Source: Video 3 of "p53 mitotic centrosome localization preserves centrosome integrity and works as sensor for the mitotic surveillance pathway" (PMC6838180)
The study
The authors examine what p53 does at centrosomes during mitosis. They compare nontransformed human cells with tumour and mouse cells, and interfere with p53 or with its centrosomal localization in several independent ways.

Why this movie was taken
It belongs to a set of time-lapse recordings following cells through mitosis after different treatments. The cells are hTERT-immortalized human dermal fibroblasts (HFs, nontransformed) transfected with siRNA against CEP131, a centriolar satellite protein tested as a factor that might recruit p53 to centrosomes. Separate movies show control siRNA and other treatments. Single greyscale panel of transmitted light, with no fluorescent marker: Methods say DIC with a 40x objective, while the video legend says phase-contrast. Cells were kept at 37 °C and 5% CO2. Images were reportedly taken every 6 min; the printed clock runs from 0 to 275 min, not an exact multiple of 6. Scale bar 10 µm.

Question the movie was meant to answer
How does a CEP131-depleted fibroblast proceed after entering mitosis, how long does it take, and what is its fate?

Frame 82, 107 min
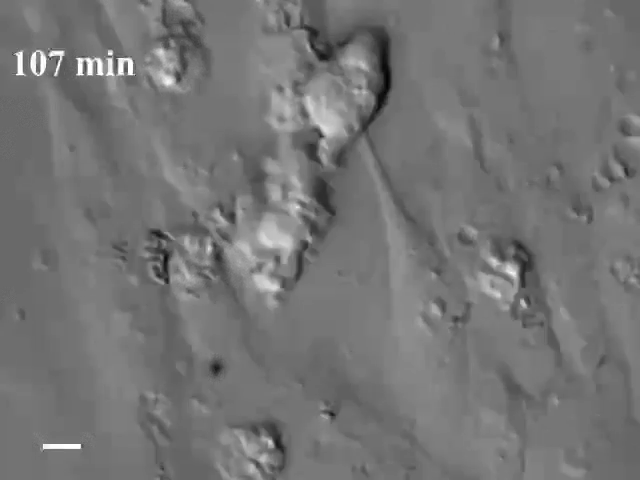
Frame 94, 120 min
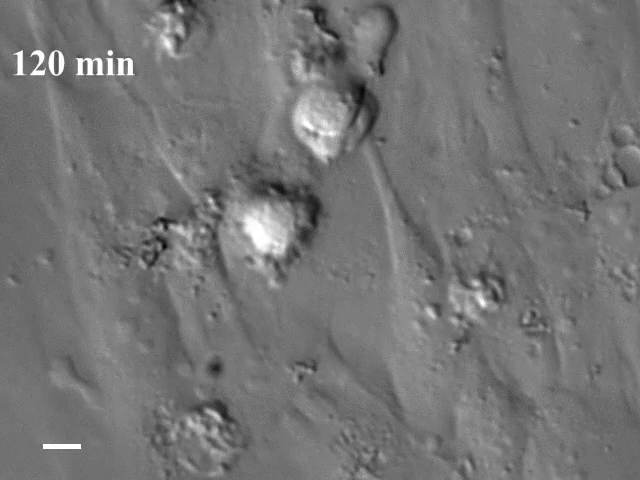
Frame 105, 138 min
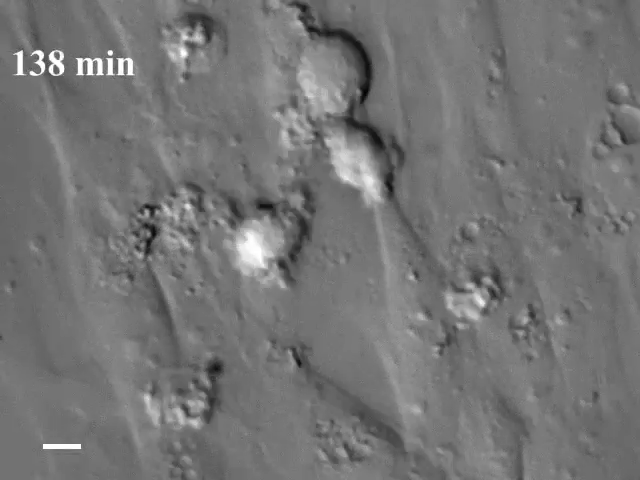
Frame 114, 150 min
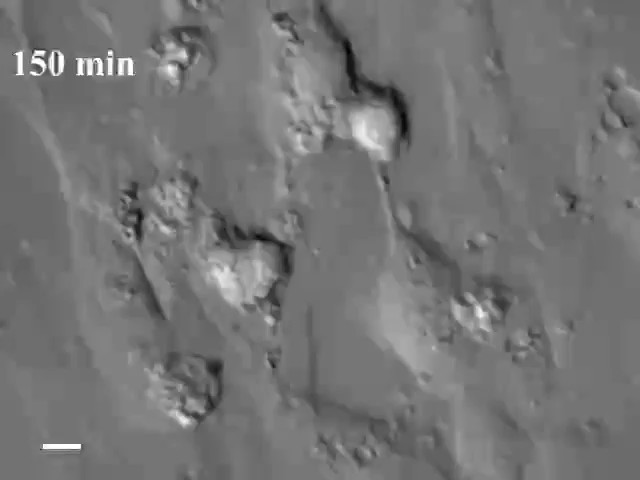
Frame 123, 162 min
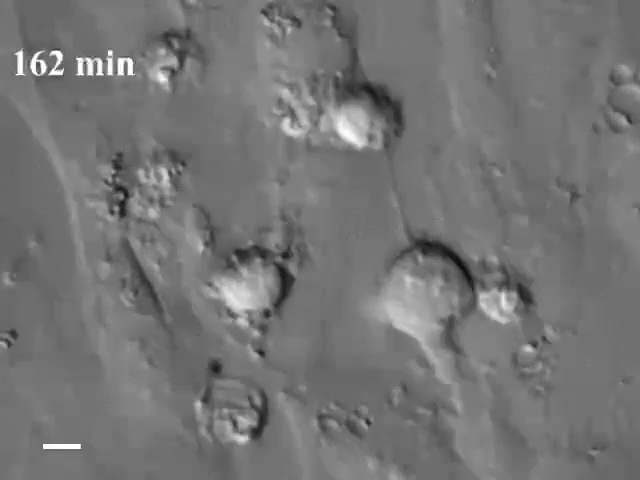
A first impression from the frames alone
One half swells and flattens while its partner stays contracted and knobbed: a dying bleb, or unequal fates of two daughters. Seen: a cleft at 107 min gives two joined lobes. The smooth one grows from about 12 to 20 µm wide between 120 and 138 min and then lies low by 150-155 min. The other remains compact and blebbing. If the smooth lobe were a sphere, that width change means a volume increase of roughly 4.6-fold, too much for growth, though shape change and poor depth information may inflate it. Inference: fluid or cytoplasm may have been driven through an open neck by unequal cortical tension. Unstable pole-to-pole pressure during cytokinesis, which can make daughters oscillate, is another explanation. If the smooth lobe is a daughter that respread, the cell divided late and only one sibling failed, which changes the fate count for this movie.

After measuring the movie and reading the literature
One half of a dividing fibroblast may survive
In one CEP131-depleted human fibroblast, filmed in a movie presented as mitotic cell death, the cell pinches into two lobes, one of which fills out and flattens somewhat as a newborn cell does while the other stays shrunken and breaks up; whether this was a late division with one dying half or a dying cell with a giant bleb could not be tested.

The tests that would settle this, a chromatin marker, a cytoplasmic dye across the neck and a death marker, cannot be run on this movie. What follows is one cell, of two CEP131i cells that completed their fate here, and none in five other films. It matters because the film is presented as an example of mitotic death.

The sequence is real. Repeated display frames collapse to one image about every 6 min. A bar like a metaphase plate is visible at 54-77 min and absent at 84 min. The cell then rounds. A cleft and upper bulge appear at 107 min, two clear lobes at 125-131 min, and by 150 min the smooth one has become a low sheet.

Size needs correcting. The smooth lobe's short axis grows from 11 to 18 µm, but it was pear-shaped at first. Its ellipsoid volume rises about 2.8-fold, not 4.6-fold. The upper share goes from 0.22 to 0.65, but the summed volume scatters from 3850 to 6876 µm3, so conservation is compatible rather than shown. A dying lobe shrinking on its own would look similar to transfer.

The flattening is selective: relief over the smooth lobe drops from SD 43 to 9.6 between 138 and 174 min, while its partner stays near 50.

Ordinary division is the best comparison. Control daughters in Video 1 are spheres of similar size that flatten in about 20-30 min. A bystander in Video 4, in the same contrast, flattens within about 30 min. The dying p53i cell of Video 2 makes clustered small blebs and no large lobe. These favour a respreading daughter, at about 0.5. Against it, anaphase was not seen, the cleft came late, flattening counted from the cleft takes 43-67 min, slower than control, and no nucleus is visible, although spread neighbours show none either. A giant collapsing bleb stays at about 0.4.

In what I read, the paper does not describe this. Figure 5 scores each mother as completing mitosis or dying, so split outcomes have no category. The legend's 1 h 18 min fits the left cell better (inference), so no miscount is shown. Fig. 3c and the supplementary images stayed unopened; their legends describe fixed cells and blots.

Pressure imbalance between halves of a dividing cell is already described (PMC8065111). What is left is one unmarked example, and a suggestion to score siblings separately. Whether CEP131 loss caused any of it is untested.

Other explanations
1. Giant bleb or sac of a dying, undivided mitotic cell, later collapsing (about 0.4). For: the main body blebs and ends like the dead neighbour; no nucleus, no anaphase, late cleft, wide neck. Against: a smooth 18-22 µm lobe holding up to about 60% of the outline-derived volume, gradual flattening with granules, and no counterpart in Video 2 (a different treatment, one cell).
2. Cytoplasm driven through an open neck by unequal tension (about 0.3; compatible with either reading). For: upper share rises from 0.22 to 0.65. Against: few images at 6 min, no depth, neck patency unseen, sums scattering 3850-6876 µm3; shrinkage of a dying lobe would give the same numbers.
3. Swelling by water uptake or growth (<0.1): no sustained rise in the summed volume, within a large error.
4. A separate overlying or neighbouring cell (about 0.07): the lobe is continuous with the body at 107-120 min, but cells overlap here.
5. Focus, repeated-frame or compression artefact (<0.03): repeated display frames were collapsed, and the compact lobe keeps its contrast in the same images.

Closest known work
Nearest opened: PMC8065111 (passages), DIAPH1 and polar cortex in HeLa; it states, citing Sedzinski 2011 (Nature, not opened), that unequal hydrostatic pressure between the two halves destabilises the furrow and polar blebs relieve it. Same: a two-lobed cell with blebbing and possible pressure imbalance. Differs: other perturbation and cell type; the passages describe no death of one sibling. Left as new: only a single unmarked example in a CEP131-depleted fibroblast.
PMC6838180 (source, opened at passages): CEP131i cells die in mitosis; no sibling-level fate found.
PMC10724242 (opened at passages): CEP131-knockout Jurkat cells are slower to undergo mitochondrial apoptosis; it cites others for more mitotic errors after CEP131 loss. Differs: knockout T cells, induced death, no daughters followed. If anything, slower apoptosis on CEP131 loss does not support CEP131 loss as the cause of death here.
PMC5691081 (opened): the terms oscillat and bleb gave no match.
Search openings only, not tests: PMC544570, microsurgery leaving two NRK daughters with different contraction and cell-cycle progress; PMC2289843, multipolar cancer mitoses with unequal chromosome segregation; PMC12322191, a C. elegans neuroblast with one surviving and one dying daughter, programmed.

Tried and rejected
DIC integration along an estimated shear axis to get a thickness or mass signal: streaked and unstable, not used. A search for a nucleus in the sheet by local contrast normalisation found none, but it also fails on spread neighbours, so it does not count. The 4.6-fold volume figure was rejected. The noise box for Video 4 was unsuitable (SD about 30, higher than the flattened cell), so only edge depth there is used. Video 4 at 0-25 min was considered: a round cell beside a bright patch that fades by about 23 min while the main cell rounds and persists; not counted as the same. Literature terms for furrow oscillation in PMC5691081 gave no match.

